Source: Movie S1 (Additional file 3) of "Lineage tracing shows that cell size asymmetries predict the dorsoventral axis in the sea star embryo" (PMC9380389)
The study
The authors use live confocal imaging, 3D cell segmentation, lineage tracing and micromanipulation to measure cell sizes in early echinoderm embryos, and to ask whether size differences are related to the body axes. They study two sea stars (Patiria miniata, Patiriella regularis), with the sea urchin Lytechinus pictus filmed for comparison.

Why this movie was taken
It is the sea urchin example of the early-cleavage recordings used to measure cell volumes. An otherwise unmanipulated L. pictus embryo was injected at the 1-cell stage with mRNAs for a membrane-bound YFP (yellow, cell membranes) and histone H2B-RFP (cyan, nuclei/chromatin). It was kept at 16 °C and imaged live from the 2-cell stage on a confocal microscope (20x objective). Single panel, 3D rendering, lateral view, animal side on top. The printed clock runs from 00:00 to 02:57, read here as hours:minutes, so about 3 min per frame over 60 frames. Scale bar 20 µm.

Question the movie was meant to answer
How do the cells divide during early cleavage, and how do the sizes of the resulting cells compare across the embryo?

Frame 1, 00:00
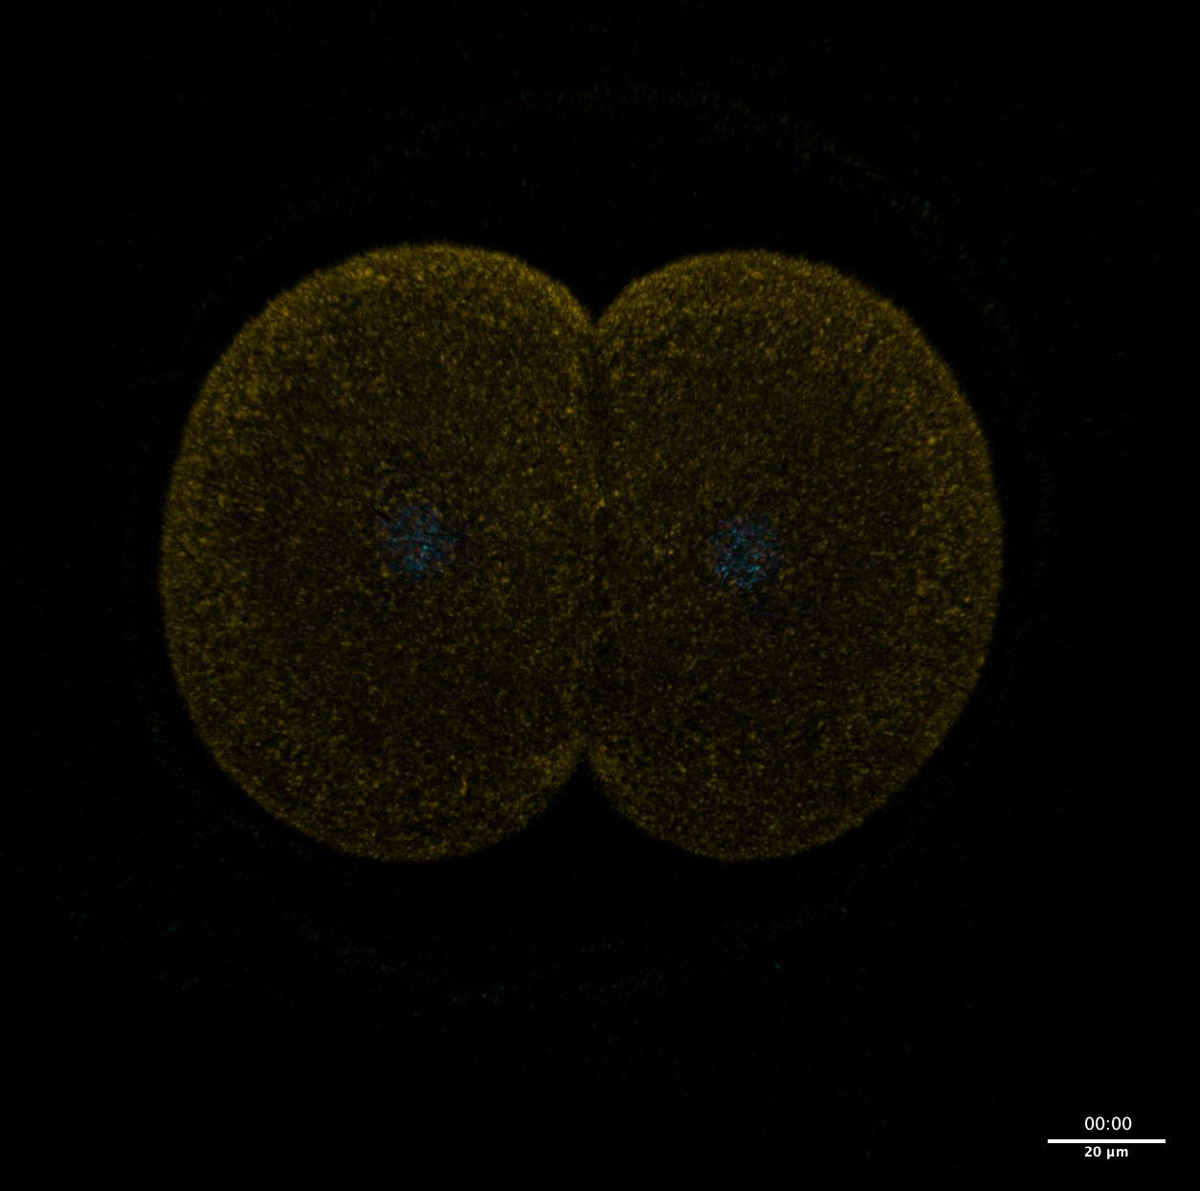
The embryo is at the two-cell stage, with both blastomeres in interphase between first and second cleavage. In each, H2B-RFP fills a round nucleus about 12 µm across near the cell centre, with no condensed chromosomes visible. The cells look nearly equal, and the boundary between them runs along the animal-vegetal axis, as expected for a meridional first cleavage in which a central spindle halves the egg. The faint ring around them is probably the fertilization envelope, which confines the embryo.

Early cleavage generally partitions a large egg without growth: maternal stores drive rapid cycles, asters position each spindle and specify the furrow, and cell volume falls with every division. In sea urchins, the second cleavage is normally meridional too and the third equatorial. At the fourth, animal cells divide equally into mesomeres, while vegetal spindles shift toward the pole, yielding large macromeres and tiny micromeres, which later act as skeletogenic and signalling cells. The experiment follows membranes and nuclei to measure when and where such size differences arise along the axis.

The membrane YFP is still weak and granular through the cytoplasm, with little enrichment at the cell contact, probably because the injected mRNA has only begun to be translated and much of its product has not reached the plasma membrane.

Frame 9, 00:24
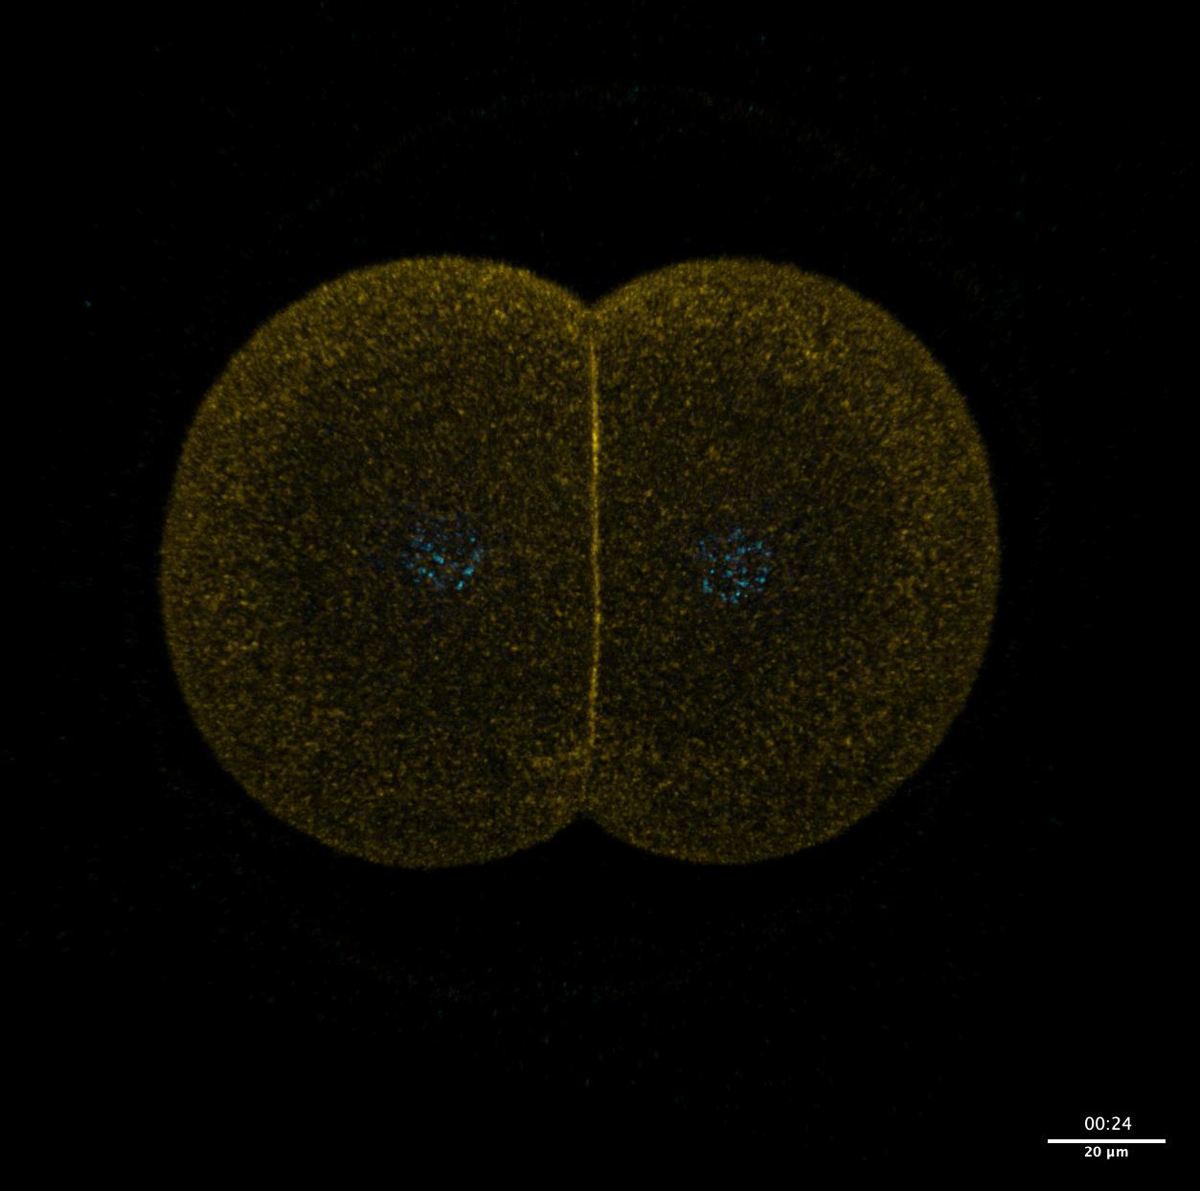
Both blastomeres have moved from interphase into mitosis of the second cycle. H2B-RFP stays diffuse in round nuclei until about 00:09, then resolves into bright, separate clusters by 00:12, first most clearly in one cell, as the chromatin condenses. The clusters remain a rounded patch rather than an edge-on bar. This fits the normal meridional second cleavage, in which the spindle would point along our line of sight and the metaphase plate would face us. Nuclear envelope breakdown is likely but unlabelled, and metaphase cannot be separated from early anaphase, since sister chromatids would overlap. No new furrow is visible.

Before condensing, the nuclei move a few micrometres closer to the shared boundary, while the blastomeres press together, lengthening their contact from roughly 70 to 86 µm. Membrane YFP now sharpens there into a continuous line, probably as newly made protein reaches the two apposed membranes, with closer apposition also helping. Cell sizes remain nearly equal.

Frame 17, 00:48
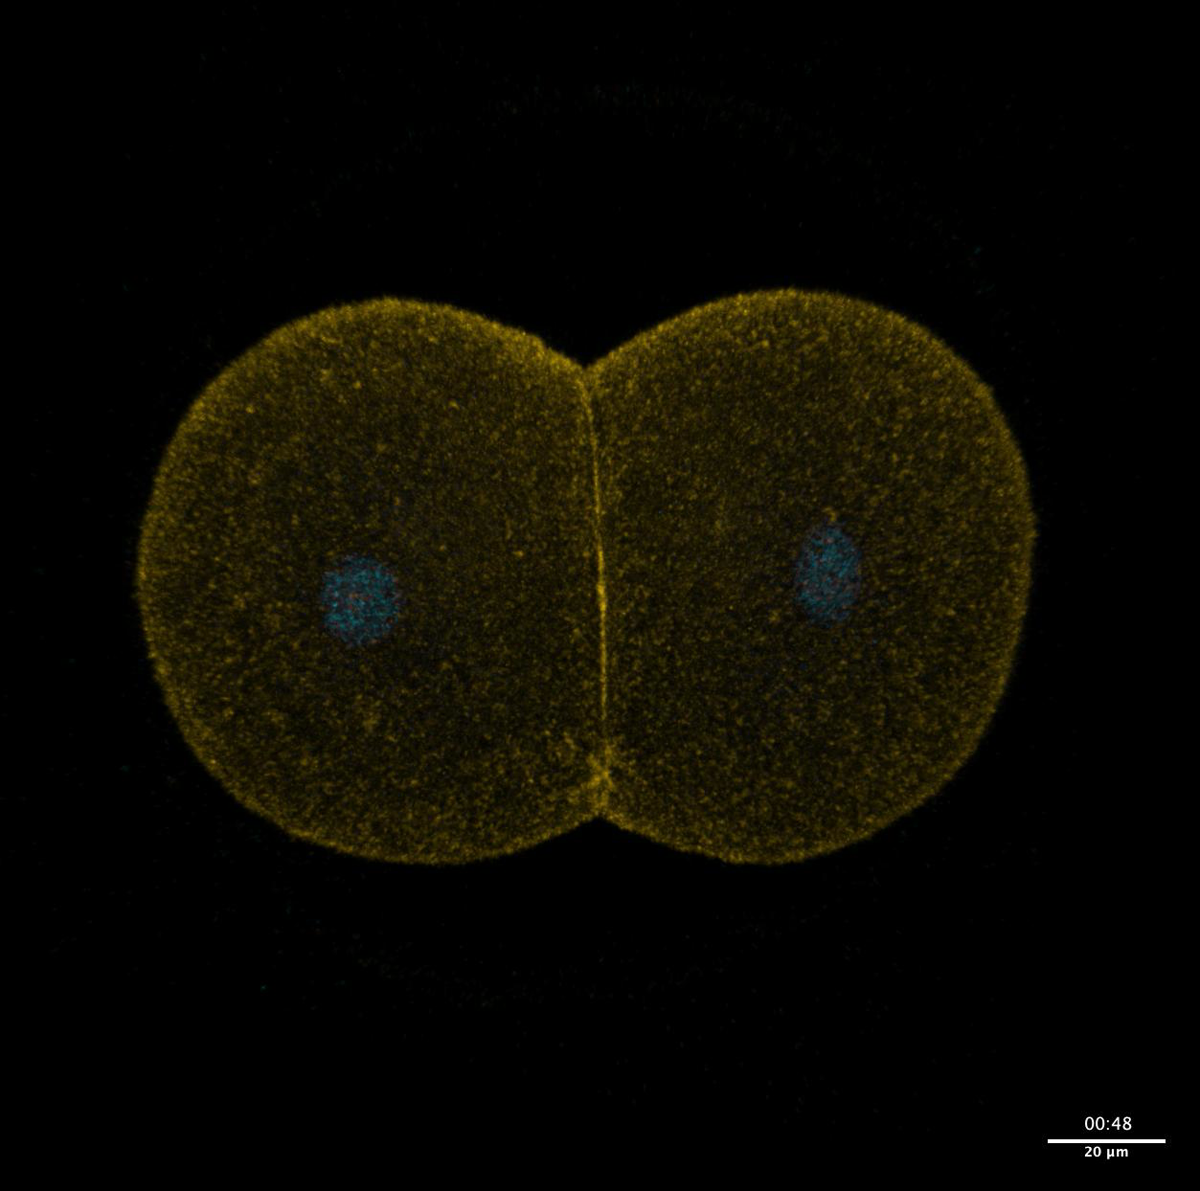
Both blastomeres leave mitosis and have probably completed second cleavage, making a four-cell embryo with one sister of each pair hidden behind the other. The condensed H2B-RFP clusters dim and spread by 00:27-00:33, first in the right-hand cell, as expected if anaphase carries the chromosomes along our line of sight. Diffuse nuclei reappear by 00:36 and swell through 00:48 as chromatin decondenses, yet each visible cell shows only one, and no furrow crosses it. Curved inner borders at 00:36-00:39 probably mark the new division plane seen nearly face-on. This supports the end-on meridional spindle suggested earlier, though depth data would be needed to exclude failed cytokinesis.

The cells round up during this exit, shrinking their contact from about 86 to 60 µm by 00:36, then press together again to about 75 µm, probably as cortical tension relaxes. The chromatin swings outward at the same time, from about 50 µm apart at 00:24 to 80 µm at 00:33 and 87 µm at 00:39, then drifts back to 80 µm. Most of this shift comes before nuclei have re-formed, so it probably follows the separating, slightly tilted spindles and the rounding cells; interphase asters could account for the later inward drift. The visible cells remain similar in size; the hidden pair cannot be compared.

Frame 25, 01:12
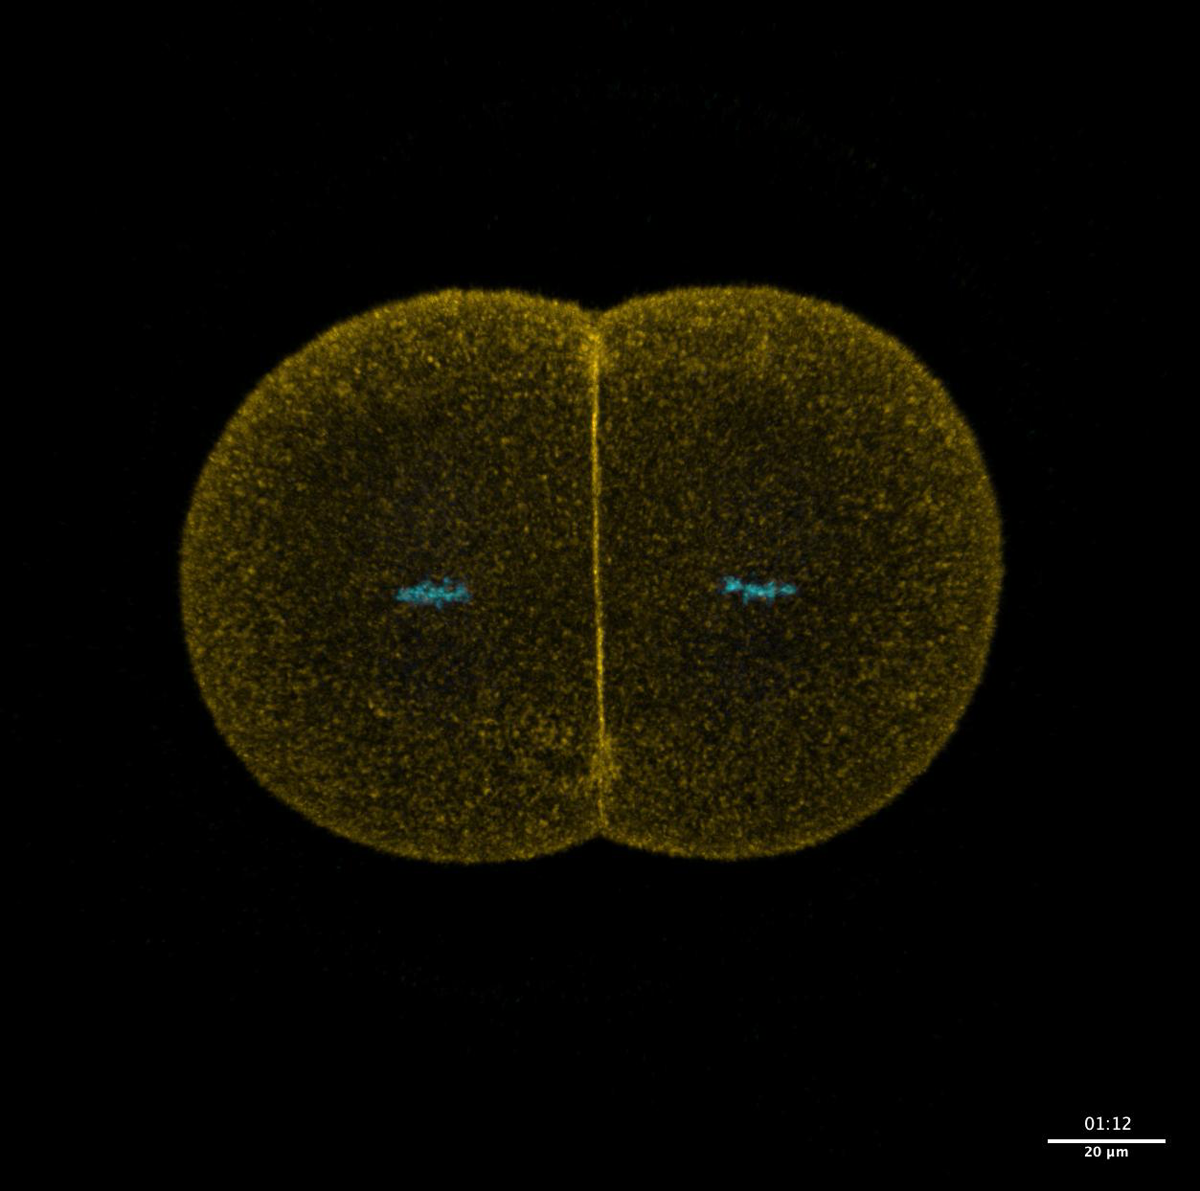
The visible blastomeres have entered mitosis of the third cycle almost in step and turned their division axis. H2B-RFP becomes clumpy between 00:57 and 01:03 as the chromosomes condense. By 01:09 it has collapsed into a bar about 12 µm long in each cell, still unsplit at 01:12: a metaphase plate seen edge-on. The unlabelled spindles must therefore lie along the animal-vegetal axis, predicting an equatorial third cleavage. The plates sit near mid-height, so a central furrow would give animal and vegetal daughters of similar size.

This turn from face-on to edge-on plates, with a single compact plate per visible cell, strengthens the case that second cleavage was completed. Centrosomes separating perpendicular to the previous spindle probably underlie it, with cell shape guiding the asters.

The blastomeres again flatten together before mitosis, with contact growing from about 76 to 87 µm, while chromatin moves steadily inward, from about 80 to 56 µm apart, probably as asters recentre it in the reshaped cells.

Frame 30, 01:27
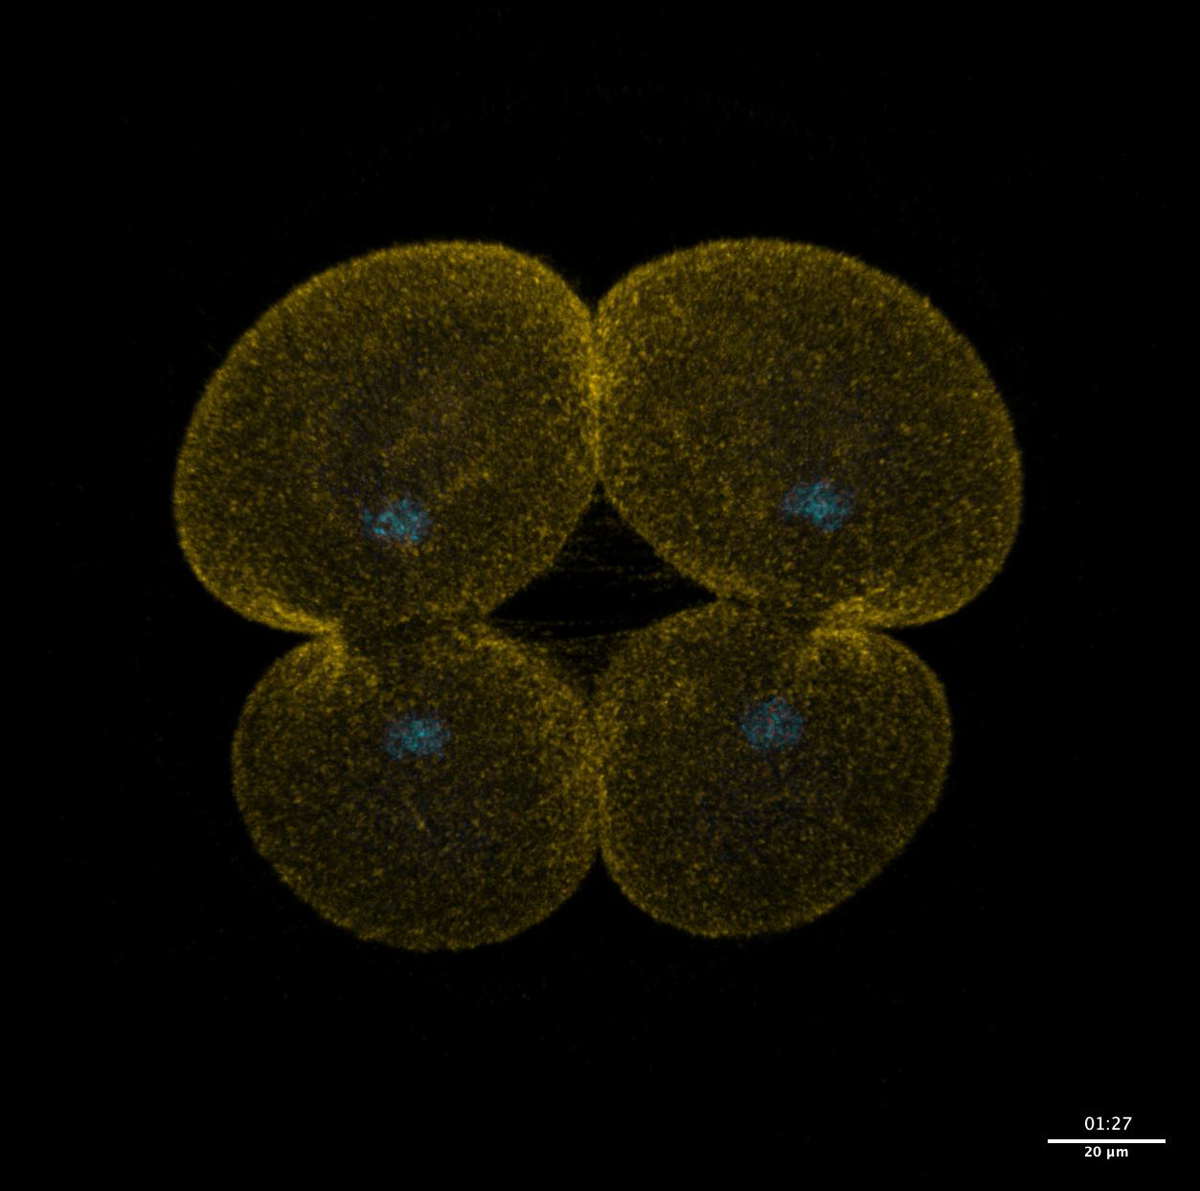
Both visible blastomeres pass through anaphase and are cleaving equatorially, into animal and vegetal daughters. The H2B-RFP plates hold until 01:15, then split along the animal-vegetal axis. By 01:18 the sister chromatid sets are about 11 µm apart in one cell and 16 µm in the other, a lag of probably a minute or so. They reach about 36 µm by 01:27, rounding into diffuse patches as nuclei re-form.

Furrows ingress between the separating sets, where spindle and asters probably focus RhoA and actomyosin. The inner side opens first, at 01:21, making a gap between neighbours that is probably the early blastocoel. The outer notch follows by 01:24. Both furrows have narrowed at 01:27, but a broad neck remains, so abscission cannot be claimed.

The furrows lie slightly vegetal of mid-height, leaving animal daughters about 70 µm wide and vegetal ones about 60 µm. My forecast of similar sizes therefore looks wrong, perhaps because the spindles sat slightly vegetally, though a tilted view could exaggerate the difference.

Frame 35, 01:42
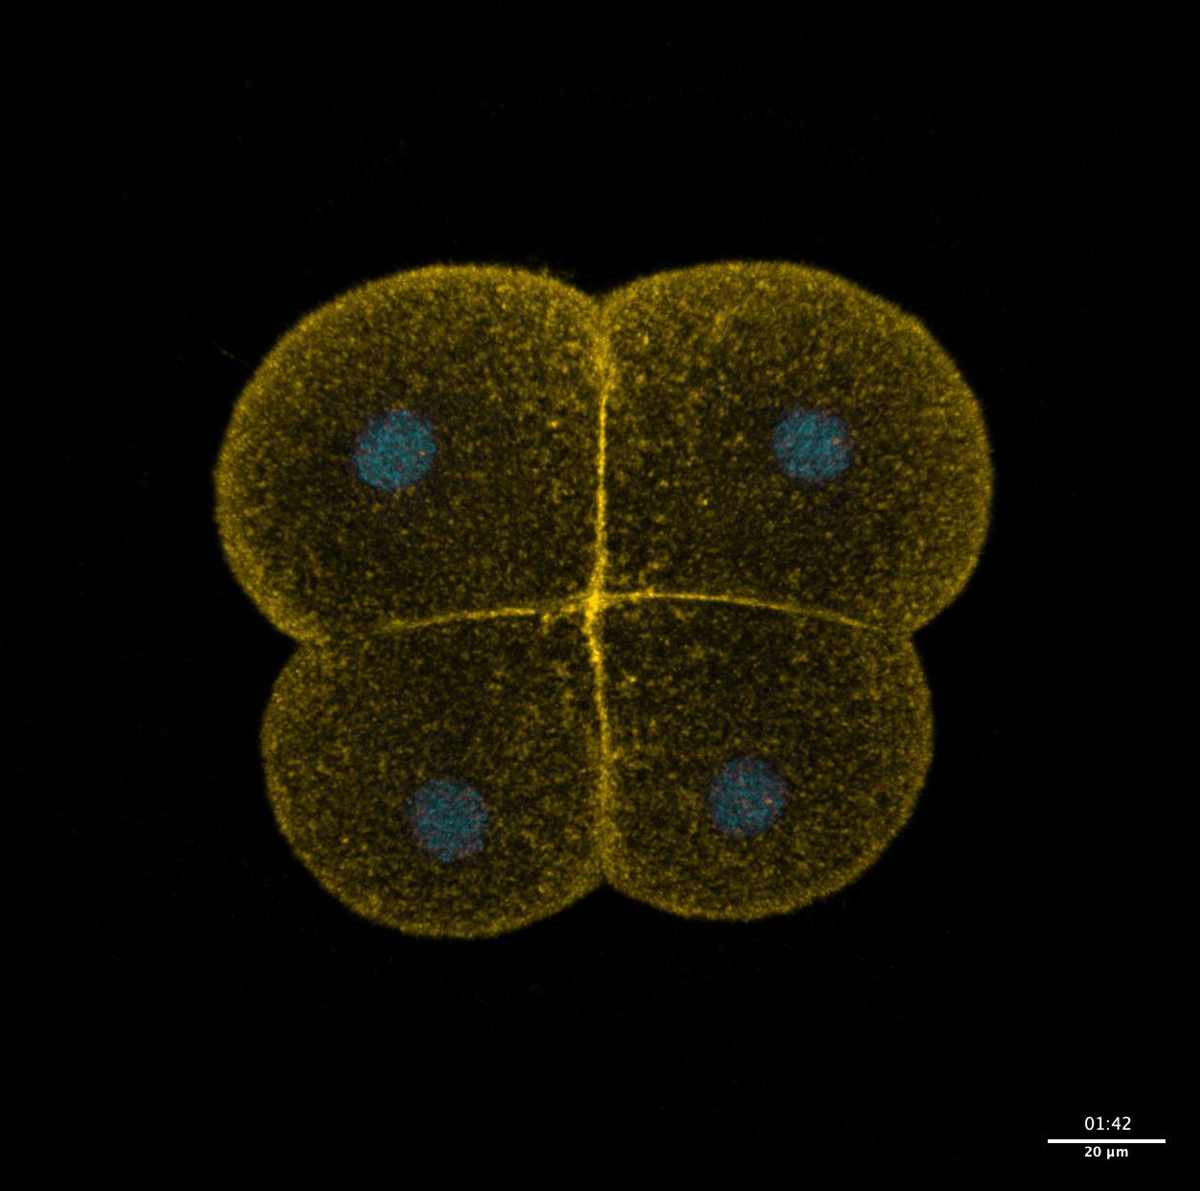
Third cleavage finishes at the level visible here, and the embryo enters the next interphase, presumably with eight cells, four of them hidden. The broad necks become continuous YFP-labelled partitions by 01:36-01:39, separating animal from vegetal daughters, although abscission itself is not resolved. H2B-RFP patches swell into round nuclei about 13 µm across as chromatin decondenses.

The rounded cells then flatten together: side-to-side contacts between animal cells lengthen from roughly 30 to 50 µm as the central gap shrinks and closes by 01:39. Falling mitotic cortical tension and adhesion probably drive this. The gap I called an early blastocoel was therefore at least partly a transient cleft, though space may persist at another depth.

Sister nuclei move from about 37-39 to 61-64 µm apart, probably carried by asters. Animal nuclei reach near-central positions, but vegetal nuclei lie some 6-7 µm toward the vegetal pole. That could foreshadow unequal fourth cleavage, or be temporary overshoot. Animal cells stay wider (about 68 versus 58 µm) and cover roughly 35-40% more projected area than vegetal ones, even after the shapes relax. Third cleavage therefore looks unequal in this embryo, although outlines from one view cannot give volumes.

